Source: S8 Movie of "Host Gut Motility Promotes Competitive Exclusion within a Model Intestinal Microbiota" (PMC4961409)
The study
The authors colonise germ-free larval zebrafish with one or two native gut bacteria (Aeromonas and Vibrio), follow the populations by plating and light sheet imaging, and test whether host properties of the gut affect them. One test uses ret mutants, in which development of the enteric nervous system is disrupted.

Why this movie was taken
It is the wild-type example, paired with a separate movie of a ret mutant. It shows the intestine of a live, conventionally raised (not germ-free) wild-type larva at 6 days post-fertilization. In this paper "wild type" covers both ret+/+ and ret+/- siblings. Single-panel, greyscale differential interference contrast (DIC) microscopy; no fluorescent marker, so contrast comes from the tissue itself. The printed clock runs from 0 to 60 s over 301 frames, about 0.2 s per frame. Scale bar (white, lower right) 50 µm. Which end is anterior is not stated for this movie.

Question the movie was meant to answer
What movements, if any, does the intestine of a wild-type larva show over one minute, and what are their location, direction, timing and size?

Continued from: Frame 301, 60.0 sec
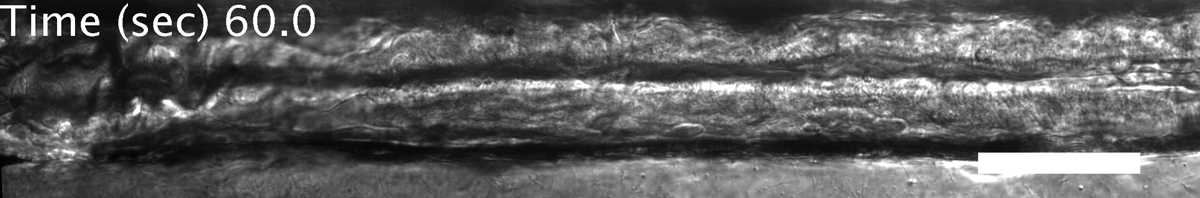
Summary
The larval gut is an epithelial tube that smooth muscle deforms, with enteric neurons generally known to coordinate the contractions. Here two contraction episodes, about 31 s apart, began where a wide, folded end meets a narrow segment and spread both ways. In the first (from about 4.2 s), the wide end's folds were pulled 5-6 µm away from the narrow segment, with further pulls near 7.5-8.8 and 10.4 s. A lengthwise deformation meanwhile ran along the narrow segment, at about 65 µm/s, then 35 µm/s, reaching its far part by about 10 s. The lumen barely changed width there. Recoil followed near the mouth (about 8-12 s), then farther along (16-18 s), and the wall rested until about 31 s.

The lumen at the mouth then opened from about 7 to 13 µm and closed abruptly at 35.7-36.1 s. A pocket opened just beyond and travelled some 170 µm along the narrow segment by 41.3 s, with the linings closing about a second behind it. It faded by 43.4 s. From 47.7 s the narrow segment slid back 8-10 µm, partly reversed, and was still by 60 s. Muscle contraction followed by relaxation and elastic recoil explains this best, though muscle and neurons were not resolved.

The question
The movie largely answers. This wild-type gut moves intermittently, in two episodes with rest between. Walls moved mostly 2-8 µm. Waves left the junction in opposite directions, and the pocket averaged about 30 µm/s, faster at first and slowest near 39 s. The deformation outran the tissue, so these are travelling waves. The second episode probably drove luminal fluid away from the wide end, though no particle marked it. Frames at 0, 14.6, 36.2, 48.4 and 60 s show rest, relaxation, filling of the narrow segment, release and settling.

Wild-type larvae generally show forward waves from the junction of bulb and intestine and churning waves toward the mouth in the bulb (PMC5130169). If that holds here, the wide end is the bulb and the narrow segment lies posterior. Orientation is not marked, and two episodes do not prove a period. The paired ret mutant movie also shows two travelling deformations about 28 s apart, so one animal of each kind cannot show what depends on ret.

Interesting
1. The two episodes differed: the first moved the wall lengthwise with little change of lumen width, while the second carried a pocket. The visible difference beforehand was a lumen that had filled at the mouth, so filling might decide whether a contraction propels contents. Confidence is high for the pocket and low for the cause. Fluorescent beads or labelled bacteria, with muscle calcium imaging over many episodes, would test it.

2. The late slide toward the wide end started together along at least 150 µm, was about twice the first recoil, compressed the tissue nearer the mouth, and then reversed. It could be elastic recoil with overshoot or active longitudinal shortening. The movement is clear, its cause uncertain. Muscle calcium imaging would separate them: passive recoil needs no new calcium rise.

3. Probable erythrocytes stopped streaming along the gut behind each wave (about 9-20 s and 40-50 s). They returned during both rests, near the mouth first and on the far side several seconds later. Contracting muscle may compress the gut's vessels, so motility could gate local blood supply. Confidence is moderate to high for the halt and moderate for compression, since slowing of the heart or vessels leaving focus could contribute. Labelled erythrocytes and vessels (gata1 and kdrl reporters), with heart rate recorded and a motility blocker, would test it.

